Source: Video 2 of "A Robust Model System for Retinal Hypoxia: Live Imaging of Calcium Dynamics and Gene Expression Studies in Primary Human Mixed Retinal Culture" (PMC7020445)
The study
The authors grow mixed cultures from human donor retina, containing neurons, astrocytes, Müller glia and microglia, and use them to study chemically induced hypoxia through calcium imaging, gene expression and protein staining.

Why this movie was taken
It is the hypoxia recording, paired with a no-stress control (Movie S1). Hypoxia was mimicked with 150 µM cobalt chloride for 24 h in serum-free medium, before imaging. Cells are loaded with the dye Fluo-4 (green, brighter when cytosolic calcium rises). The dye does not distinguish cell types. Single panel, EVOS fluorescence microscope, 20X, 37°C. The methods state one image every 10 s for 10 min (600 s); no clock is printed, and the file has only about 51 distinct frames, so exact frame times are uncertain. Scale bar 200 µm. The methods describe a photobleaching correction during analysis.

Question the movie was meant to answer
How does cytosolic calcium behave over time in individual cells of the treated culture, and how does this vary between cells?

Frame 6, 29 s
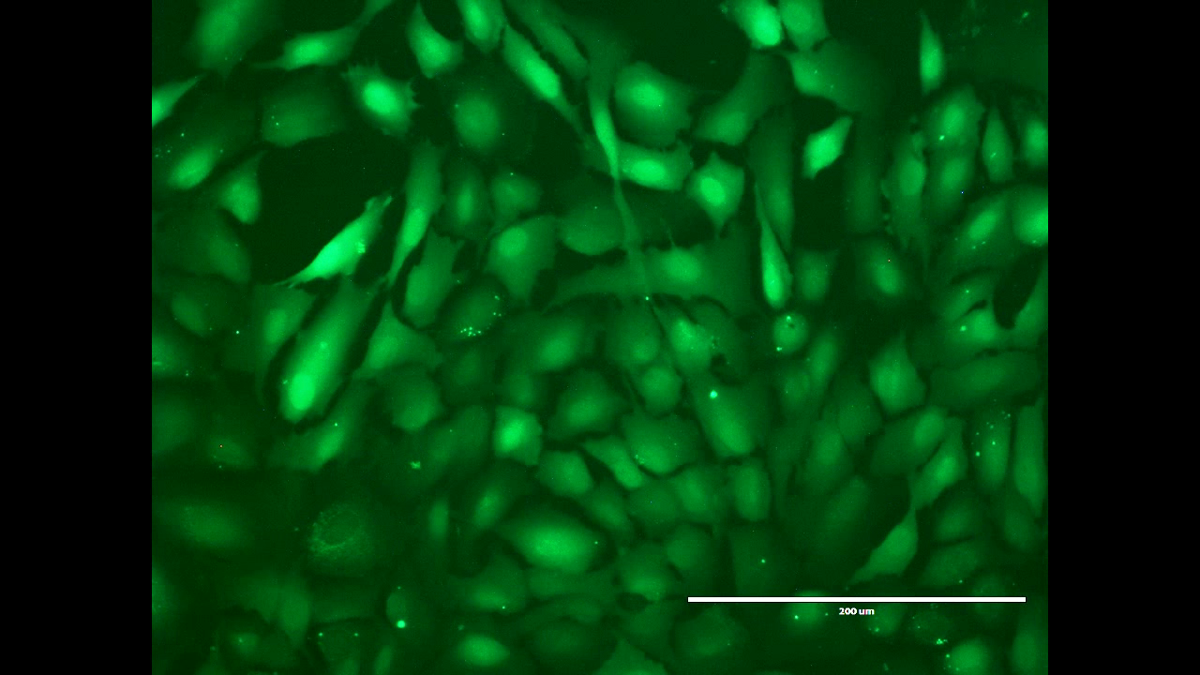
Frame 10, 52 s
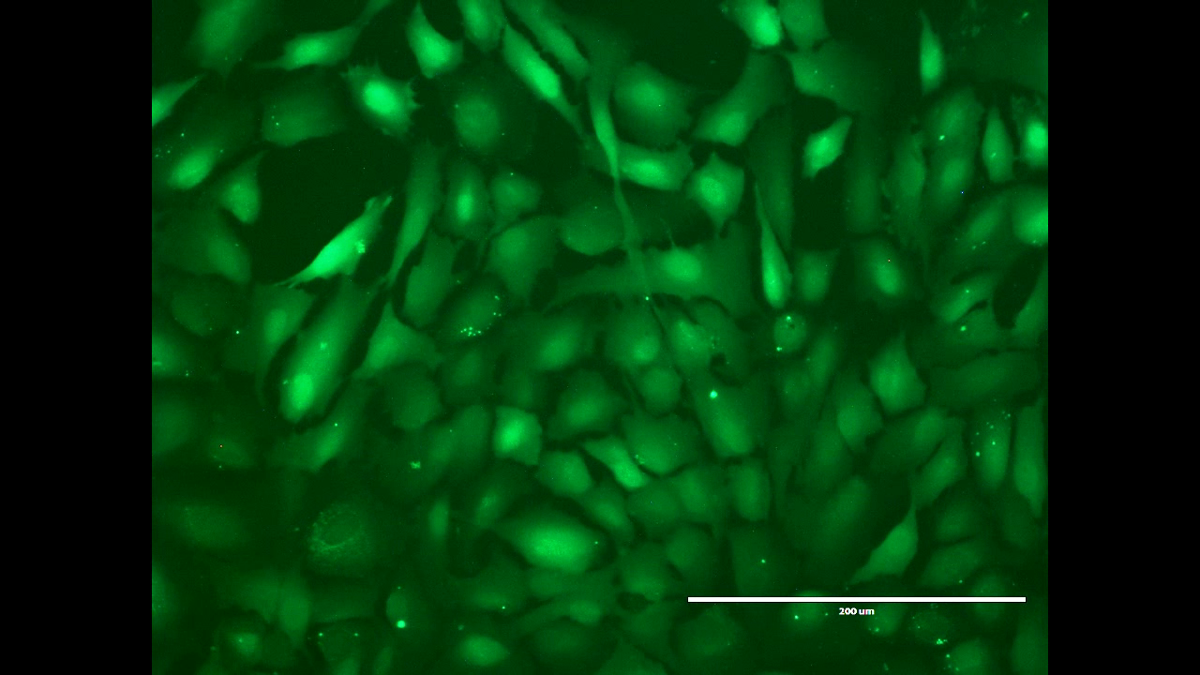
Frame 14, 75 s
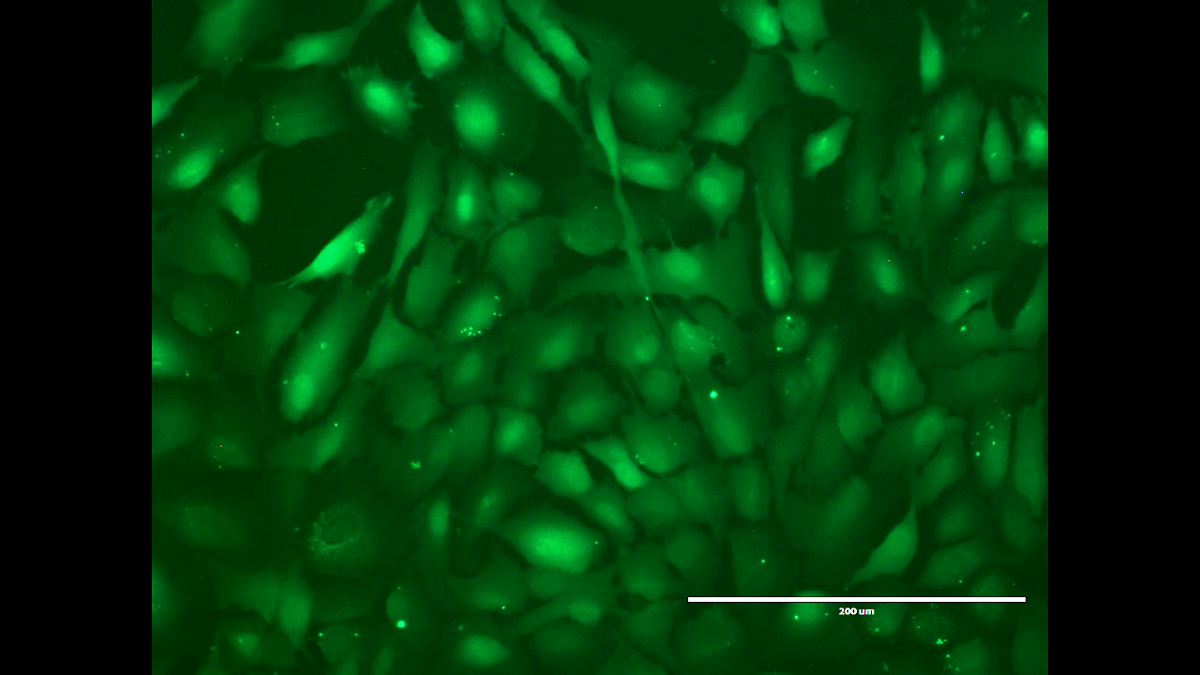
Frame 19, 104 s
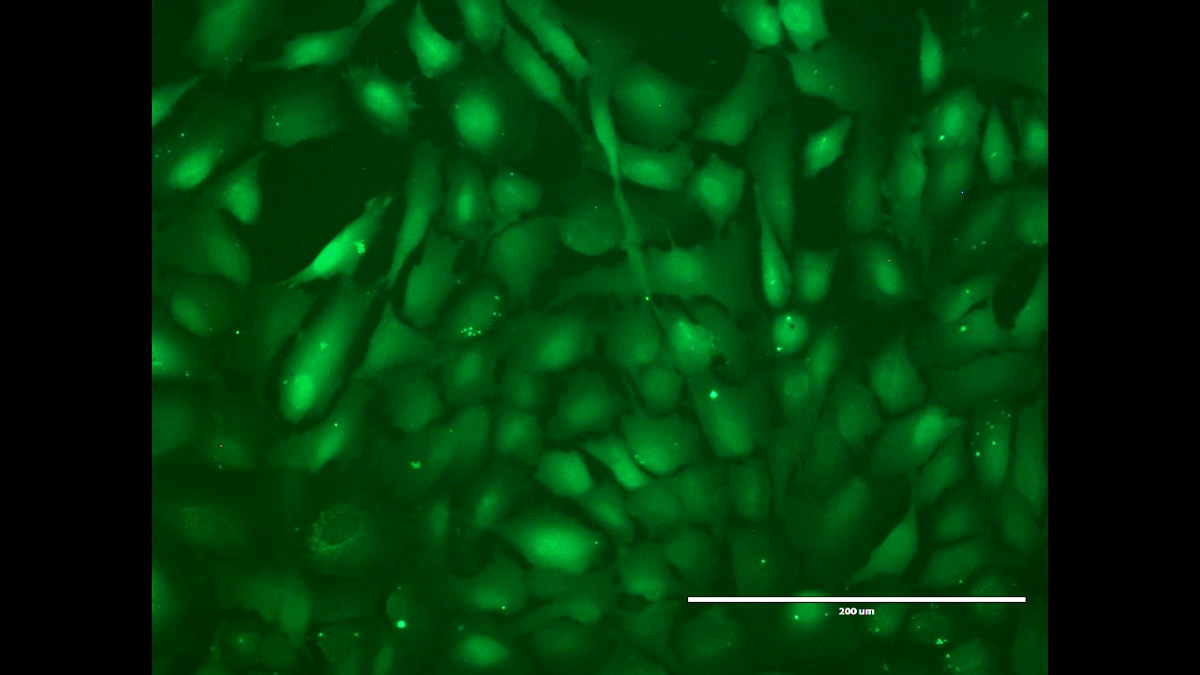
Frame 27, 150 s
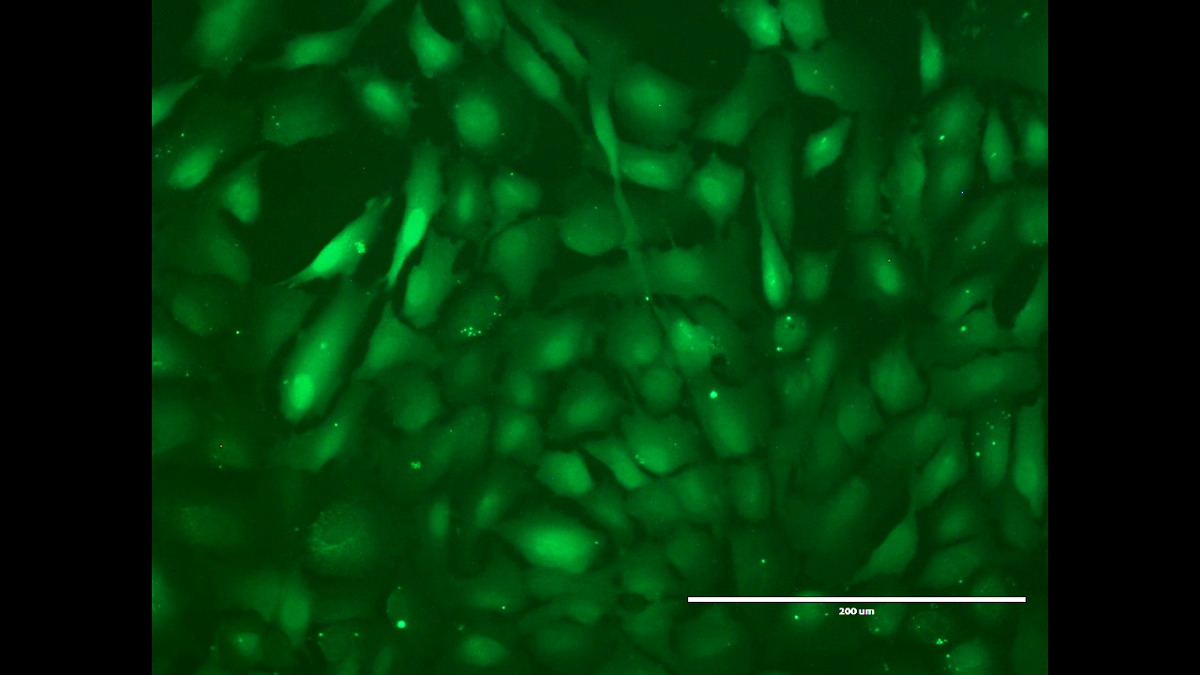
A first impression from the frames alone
Widespread repeated calcium pulses after 24 h of cobalt, an ion expected to dampen calcium entry. Seen: many cells brighten and dim reversibly with their own timing; the matched analysis in the summary gave two or more rises in 52% of 125 cells, against 3% of 87 in the no-stress movie. Established: cobalt blocks many voltage-gated calcium channels and stabilises HIF-1α. Metal ions including cobalt have also been reported to mobilise stored calcium through a surface receptor in some non-retinal cells. Inference: the cobalt-conditioned culture may be pushed into store-driven oscillation, either by a HIF programme that raises ATP release or receptor and IP3 signalling, or by the metal itself and not by hypoxia signalling. Only the metal explanation would weaken cobalt calcium data as a stand-in for hypoxia. One field per condition, different cell density and identification by file number limit confidence.

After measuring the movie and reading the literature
More calcium pulses in cobalt-treated human retinal cultures
In one movie of a human retinal culture treated with cobalt for a day, 69 of 115 cells show two or more calcium rises, against 11 of 73 in the one untreated movie sampled the same way; the source paper already reports this, and the movies cannot show the cause.

The decisive tests for cause cannot be run from these files: there is one cobalt field, one control field, and no washout, low-oxygen, metal-free or calcium-free condition. What follows is about what is seen.

In the cobalt movie cells brighten and dim as whole cells, at their own times, often repeatedly. A square cell in the central sheet pulses at least three times while its neighbours do not follow. The file holds only 25 distinct images, and the first is dropped because cells and empty background brighten together by a third at frame 6.

With the control resampled to the same 24 images, 69 of 115 cobalt cells and 11 of 73 control cells show two or more rises of at least 10%. Jittered resampling leaves the control at 5-19%. Cells of matched brightness still differ, 36/56 against 7/48, and so does the second half alone, 55/115 against 10/73 with at least one rise. Three results narrow the claim. At 5%, with the control at its full rate, the control has as many rises or more. Injected 10% pulses are missed. Pulsing fades during imaging in both movies, and the paper's own control raster is crowded at the start. The claim is thus for larger rises, in this one pair of fields.

The paper already reports it: the abstract gives more cells with higher amplitude and frequency, Fig. 5 shows these fields, and Figs 6 and 7 plot the counts. Its donor samples under normal conditions hold about 13-22% hyperactive cells, far above the few per cent of the Fig. 7 control, and its repeats may be resamplings of one pool (inference).

The paradox about channel block is weak: cells were washed three times before imaging, so little cobalt should remain outside (inference). The same washing weakens the receptor idea, whose nearest support is an acute response in smooth muscle. A change of cell state over 24 h fits best: post-ischaemic astrocytes in slices pulse 7- to 20-fold more, partly through TRPV4, and HIF-P4H-2 hypomorph astrocytes have larger store-operated entry, though normal ATP responses. Viability was about 62%, so injury and HIF signalling cannot be told apart.

Verdict: confirmed in the pixels for rises of 10% or more, already in the paper, cause undetermined.

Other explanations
1. Field, dish or donor difference without a cobalt cause (about 30%). For: one field each; density and morphology differ and S1 bleaches more. Fig. 8 donors, normal conditions by the text, hold about 13-22% hyperactive cells against about 3-6% in the Fig. 7 control and about 29% in hypoxia, so baseline spread is large (cluster borders may differ between the figures). Against: within each movie neighbour number does not predict pulses (S2 rho 0.15, p=0.12; S1 rho 0.01); >=2 rises at 4-5 neighbours 55% of 38 vs 17% of 40, at 0-3 45% of 20 vs 18% of 17, at 6-7 71% of 38 vs 7% of 14. This does not exclude a whole-dish effect.
2. Direct metal action on a receptor (about 8%). For: 100 uM cobalt raises calcium in smooth muscle cells; for nickel the response needs OGR1, Gq and IP3R and persists without external calcium. Against: acute, about 30 s, with metal present; here cells were washed three times in HBSS before imaging, which should remove most outside cobalt (inference). Stored cobalt untested.
3. Sampling, bleaching, brightness or display artefact (about 7%). For: the difference depends on threshold and sampling (5% level, full S1: no excess in S2). Against: it holds at 10-30%, after jitter, brightness matching, dropping the start and detrending.
4. Light-, handling- or dye-evoked activity as a contributor, not exclusive. For: decay in both movies; control spikes pile up at time 0 in Fig. S6A; Fluo-4 can induce spikes in SCN cells. Against as sole cause: same stated protocol for both.
5. Cell-to-cell spread. Neighbour correlation is weak and similar: S2 0.069 (null 0.012+-0.021), S1 0.063 (null 0.009+-0.032); optical spill-over could give it.

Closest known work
PMC7020445 (source, opened): nearest; same fields, same result, more cells. Nothing is left as new in the observation.
PMC3384594 (opened): spontaneous astrocyte transients up 7- to 20-fold after hypoxia/ischaemia, partly TRPV4; rat slices, no cobalt.
PMC7928385 (opened): 0.7 mM CoCl2 for 12 h raises Fluo-4 in hippocampal neurons in calcium-free medium; mean level, not pulses.
PMC12661440 (opened): acute Ni, Co, Mn mobilise calcium in smooth muscle (OGR1/Gq/IP3R shown with nickel), beside a slow HIF effect; the two-route idea is thus in print, in another cell type and acutely.
PMC7814479 (opened): HIF-P4H-2 hypomorph astrocytes, raised store-operated entry, normal ATP response.
PMC2835761 (opened): Fluo-4 loading induces spikes in SCN cells.
PMC10351036 (opening of abstract only): acute hypoxia inhibits high-voltage-activated calcium current in retinal ganglion cells.
What remains untested: whether cobalt metal or HIF drives the retinal pulses.

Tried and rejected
Rejected: the jump at frame 6 as a calcium event (background jumps equally); drift; bleaching, brightness or resampling phase as the whole source of the difference at 10% or more; local neighbour number as the source. Not upheld: an excess of small 5% rises, which disappears against full-rate S1. Not resolved: true frame interval, pixel-level match to Fig. 5 (figure files not available to scripts), cell type, calcium source. Neighbour synchrony is weak and similar in both movies. The first drift script failed on a library argument and was rerun.

